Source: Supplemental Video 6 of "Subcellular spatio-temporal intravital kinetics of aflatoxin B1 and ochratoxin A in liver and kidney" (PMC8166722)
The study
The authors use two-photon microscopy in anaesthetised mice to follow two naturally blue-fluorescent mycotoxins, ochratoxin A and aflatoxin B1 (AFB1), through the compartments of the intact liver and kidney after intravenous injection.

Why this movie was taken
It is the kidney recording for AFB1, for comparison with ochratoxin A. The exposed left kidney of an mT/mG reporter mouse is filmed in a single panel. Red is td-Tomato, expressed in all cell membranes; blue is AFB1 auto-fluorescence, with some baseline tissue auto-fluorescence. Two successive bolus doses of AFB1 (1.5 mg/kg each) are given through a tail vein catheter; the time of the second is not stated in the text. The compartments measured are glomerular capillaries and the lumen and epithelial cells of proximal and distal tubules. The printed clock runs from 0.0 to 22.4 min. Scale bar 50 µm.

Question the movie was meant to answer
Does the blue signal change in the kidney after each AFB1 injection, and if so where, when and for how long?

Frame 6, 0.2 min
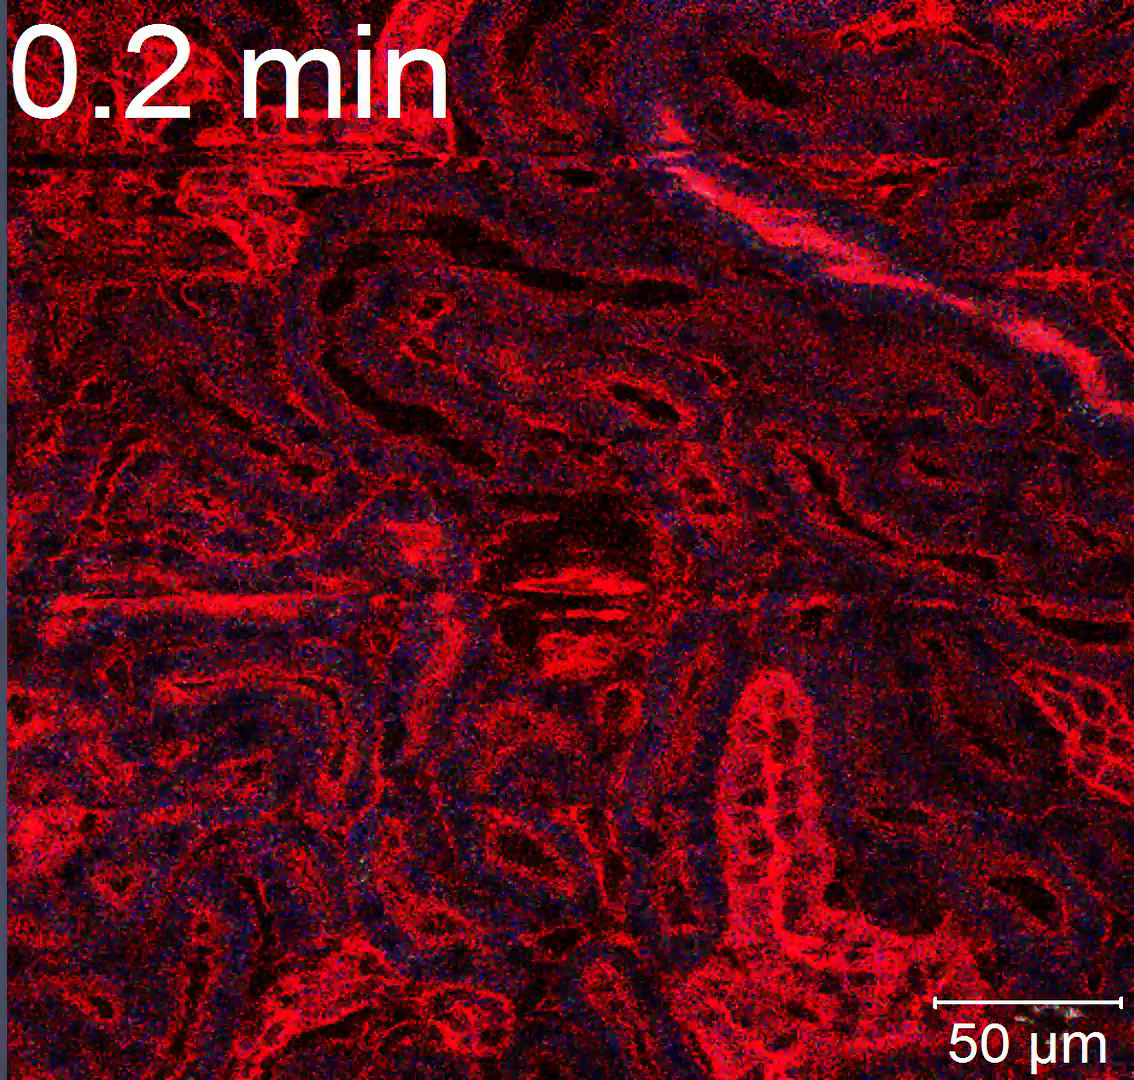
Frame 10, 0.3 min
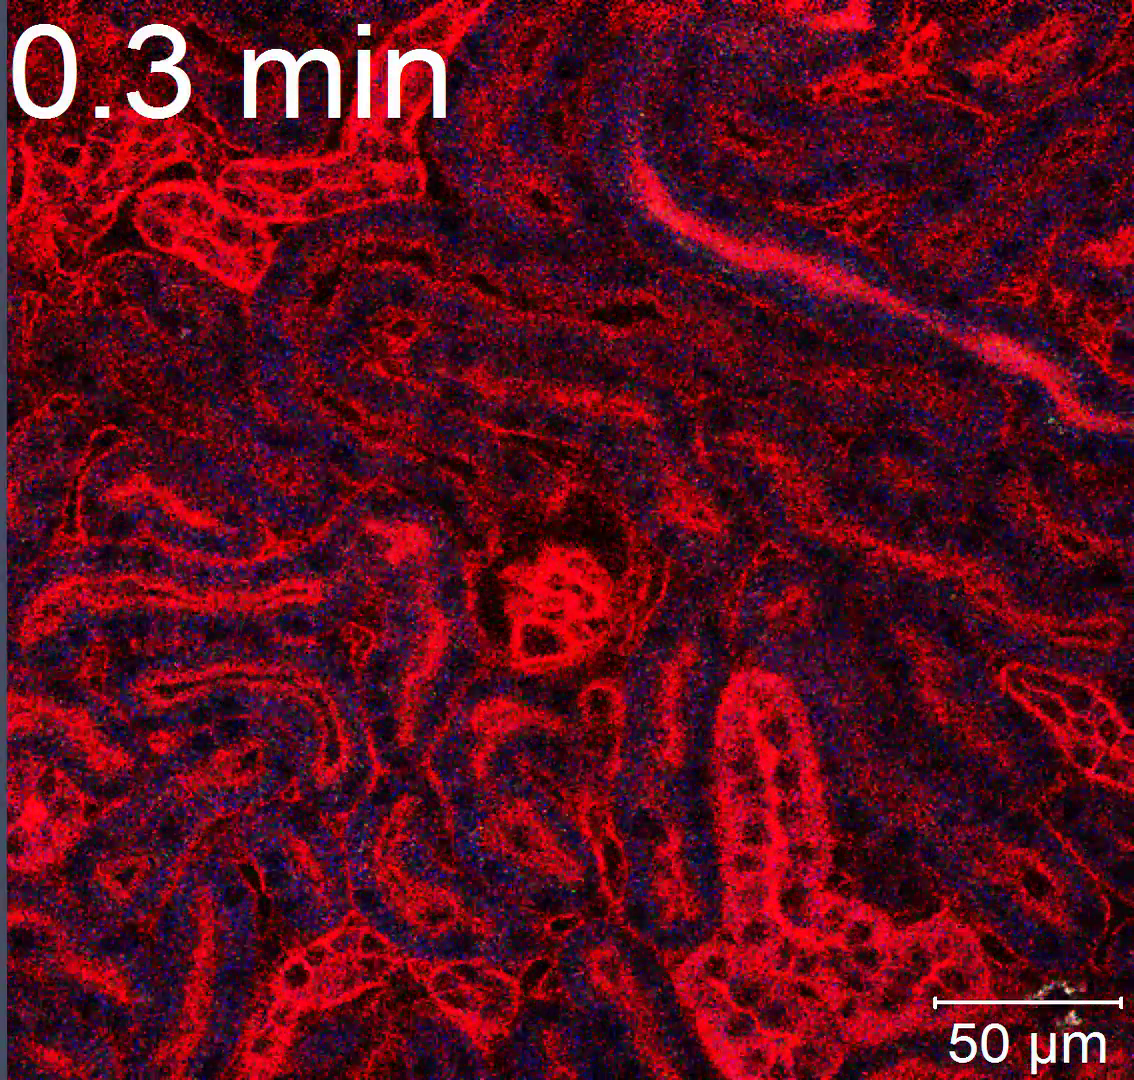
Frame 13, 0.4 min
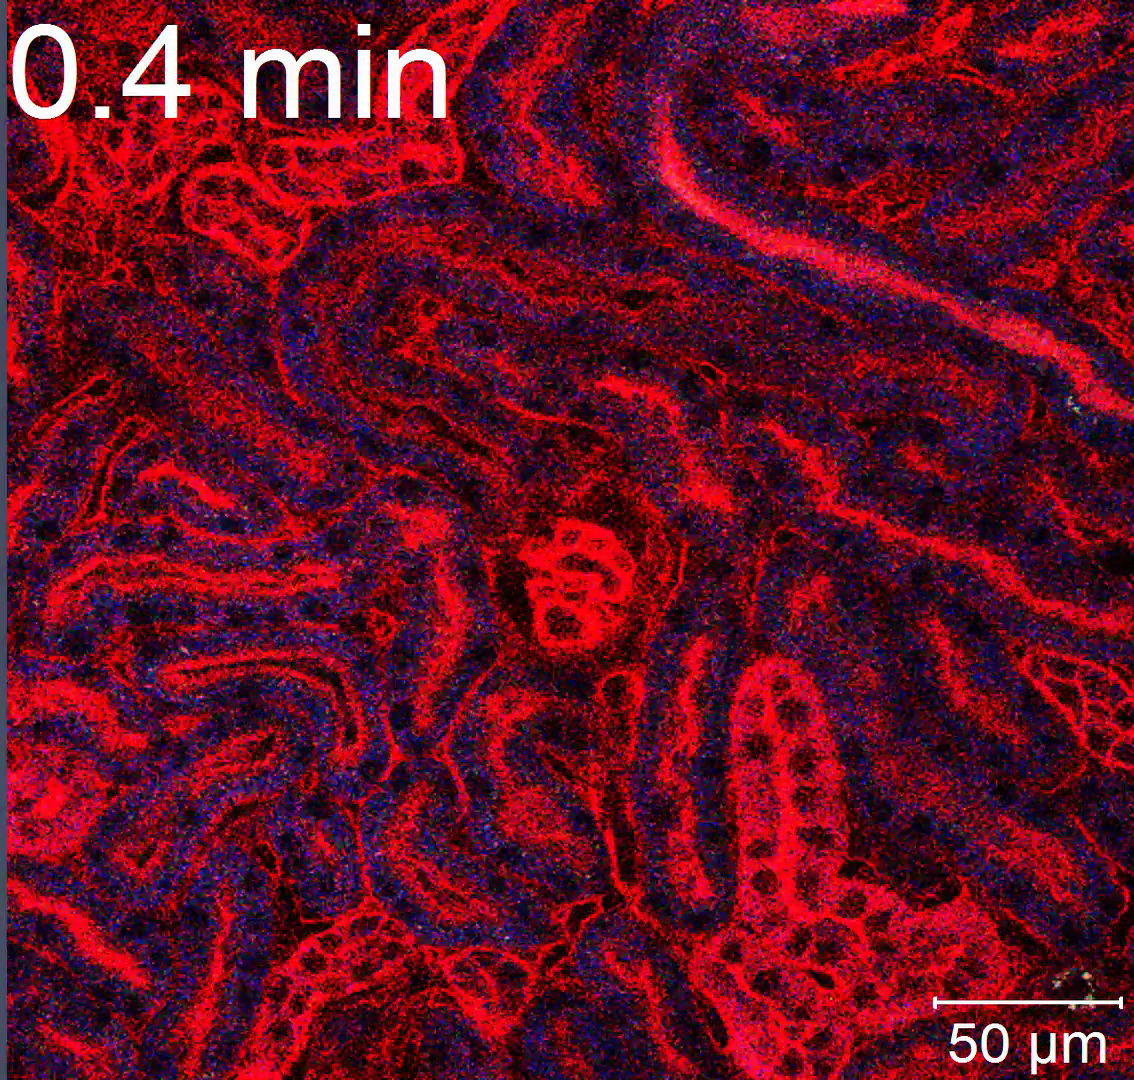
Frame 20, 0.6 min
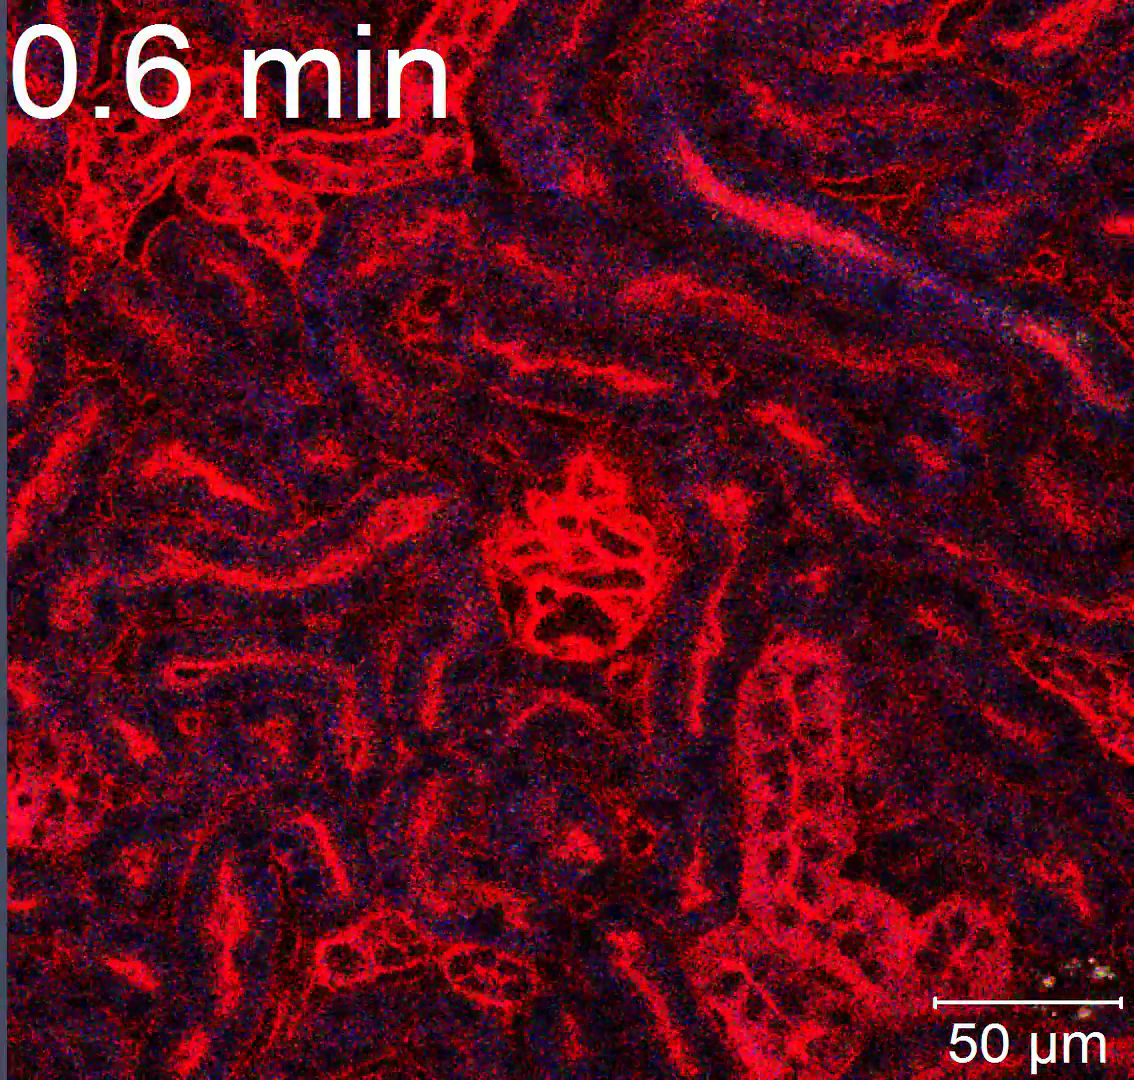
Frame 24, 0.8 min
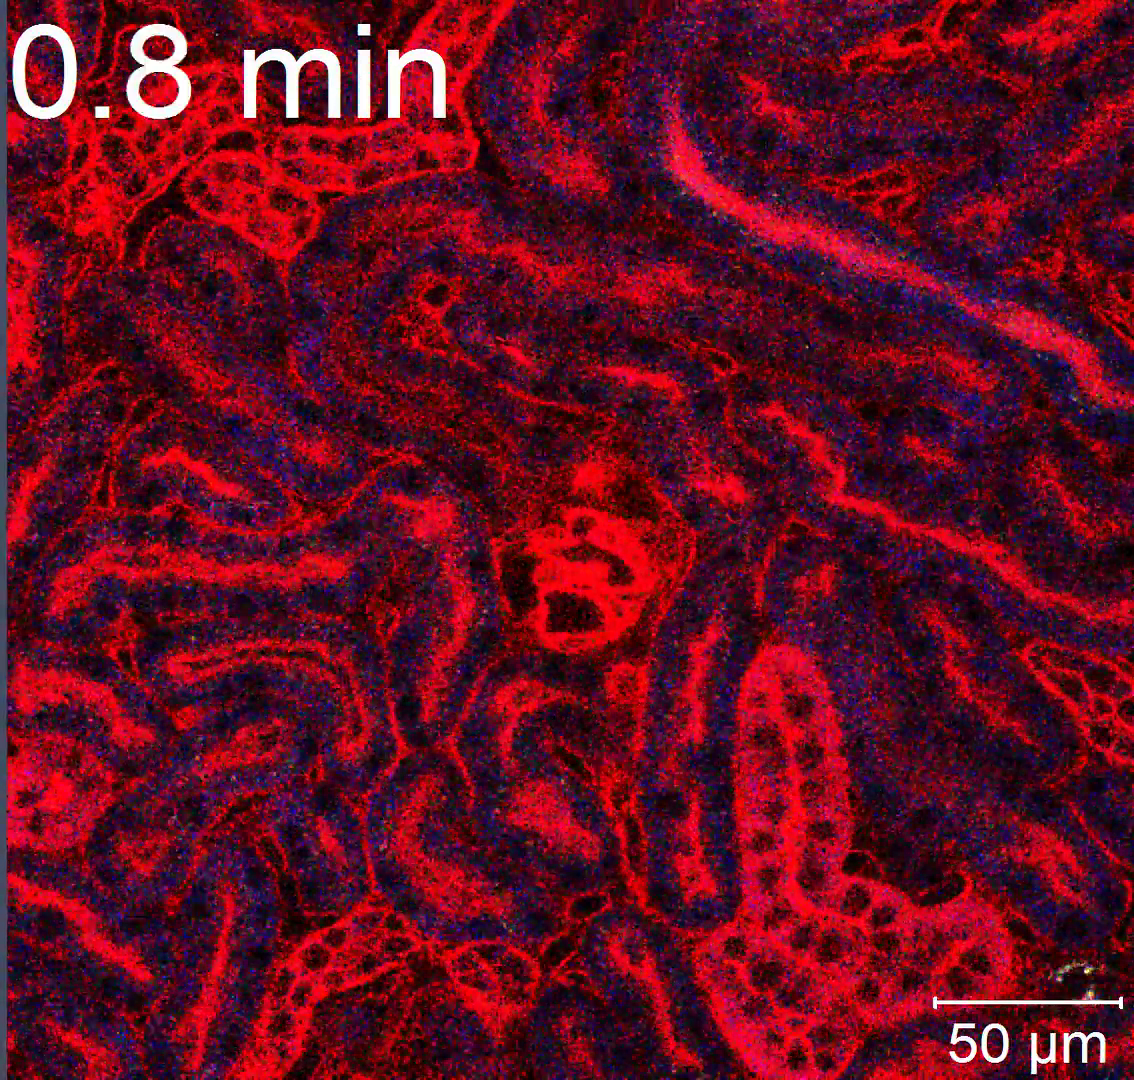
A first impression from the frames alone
Proximal lumens close within seconds of each presumed injection, then refill: a repeated filtration stop. Seen: most lumens are open at frame 1. After the jolt at frame 6, brush borders meet by frames 10-13, the early proximal tubule reopens from about frame 30, and most other tubules are open by frame 46. The same sequence follows the jolt at frames 136-137. Glomerular loops and nearby vessels keep dark, open interiors. Established: proximal lumens empty quickly when filtration stops while reabsorption continues. Inference: the bolus (toxin, solvent, volume or handling) briefly stops filtration. This is not part of the study's question, and it would confound any intravital toxin kinetics measured in the first minute, including lumen and epithelium regions of interest.

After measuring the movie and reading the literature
Kidney tubules briefly shut after each presumed injection
In one mouse kidney, all nine widely open stretches of tubule that were measured closed within about 20 seconds of each of two presumed aflatoxin injections and then reopened; a brief stop in filtration is the likeliest cause but was not measured.

A proximal tubule stays open because the glomerulus keeps pushing fluid into it while its wall takes fluid back. If inflow stops, the lumen empties in seconds. This recording may show that, but pressure, filtered dye and vehicle alone were not recorded, so the cause is inferred.

What is seen is firm within one movie of one mouse. Nine of sixteen traced lines had a usable open lumen. All nine closed after the first jolt and all nine reopened; all nine closed again after the second. Eight regained half their opening by frame 174 and the ninth soon after. The other seven lines began nearly shut and test nothing; four of them rose. The mean of seven wide lines fell from about 0.6 to below 0.1 by frames 14-19 and was 0.64 at frame 50. Focus swings widely, yet in frames 8-10, matched at arteriole and tuft, eight of nine lines were already at half or less, and at frames 37-41 two lines were shut while another was open.

Several results count against a tidy story. The limb nearest the glomerulus ties for first to reopen, but the next limb of the same tubule reopens after four other lines, so a wave from the filter is not shown. Of two dark spaces used as vessel controls, one shrank like a lumen. Wall width was judged in one tubule only. Filtration arrest remains the likeliest reading at about even odds, ahead of motion or handling and of water drawn out by DMSO.

The ochratoxin A kidney gives a useful, imperfect comparison. Its first tubule stayed open and carried the blue bolus, and neither of two doses caused full closure, but four of six large lumen components narrowed after each. It had bicarbonate instead of DMSO:PBS and much less motion. Toxin, solvent and handling cannot be separated.

The practical point is a possible confound. Blue along the lumen falls with openness in all eight lines, also relative to the wall. Two tubules shut minutes after the second jolt read as bright as at the dose peak or brighter. But wall blue follows openness too, and the authors' regions are unknown, so an effect on Fig. 6d is possible, not shown. The paper's text does not mention closure, though Fig. 6b displays it.

The nearest paper opened describes lumen narrowing after an hour of clamping; fast collapse after stopped filtration is recalled physiology. What is left as new is one reversible instance around presumed AFB1 injections. Vehicle-only injections with pressure and a filtered dye would decide.

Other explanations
1. Motion, handling or gasping, compressing the kidney or its vessels (about 20%). For: a large jolt precedes both closures (2 of 2), and OTA had small motion and weak narrowing. Against: lumens stay shut about a minute after lateral position settles. If it acts through renal blood flow it merges with the main reading.
2. Osmotic withdrawal of water by 50% DMSO (about 15%). For: proximal wall is very water-permeable (established). Against: closure outlasts a bolus passage; wall did not thin in the 1 tubule judged. Not excluded, and staggered reopening is weak evidence against it.
3. Focal depth as the whole cause (about 5%). For: large depth swings. Against: 8 of 9 lines half-closed or less open at depth-matched f8-10; R1040 and M550 shut while S1down open at f37-41.
4. Toxin-driven epithelial swelling (about 5%). Against: closure starts before or with the blue rise and reverses in 1-2 min.
Remainder about 5%: other causes.

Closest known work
PMC8050301 (opened at passages) is the nearest opened paper: rat intravital imaging, lumens narrowed and 30-40% of tubules blocked within 10 min of reperfusion after 60 min clamping. Same: live narrowing of lumens. Differs: ischaemic injury with shed brush border, not a closure reversing within 1-2 min.
PMC8166722 (opened): the source, closure not discussed.
PMC8210690 (opened at passages): single-nephron filtration from a filtered dye; the needed test, no closure in the passages.
PMC8988037 (opened at passages): review, measures arterial pressure during imaging.
PMC9192459: title and opening only.
Recalled, not opened: lumen collapse after renal artery clamping ('occlusion time', Leyssac; Steinhausen), probably the true closest phenomenon.
Left as new: only that it happens reversibly around presumed AFB1/DMSO boluses in this recording, where it could affect toxin readings.

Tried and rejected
Rejected: focus change as the whole cause; field-wide brightness change (local ring normalisation keeps the closure). Came out against the reading: glomerulus-first reopening (S1arch late); vessels as a clean control (1 of 2 fell); clean absence in the ochratoxin movie (4 of 6 components narrow; mask mean 0.85 to 0.78, then 0.79 to 0.70; colour overlap with blue not excluded). The first 70 decoded frames of 2 AFB1 liver movies show a blue rise without a comparable jolt, so delivery need not cause motion. Failed calls: 1 and 15, redone in 5 and 19. Searches found no direct precedent; one last search was refused at the limit. No calls remained for further tests.

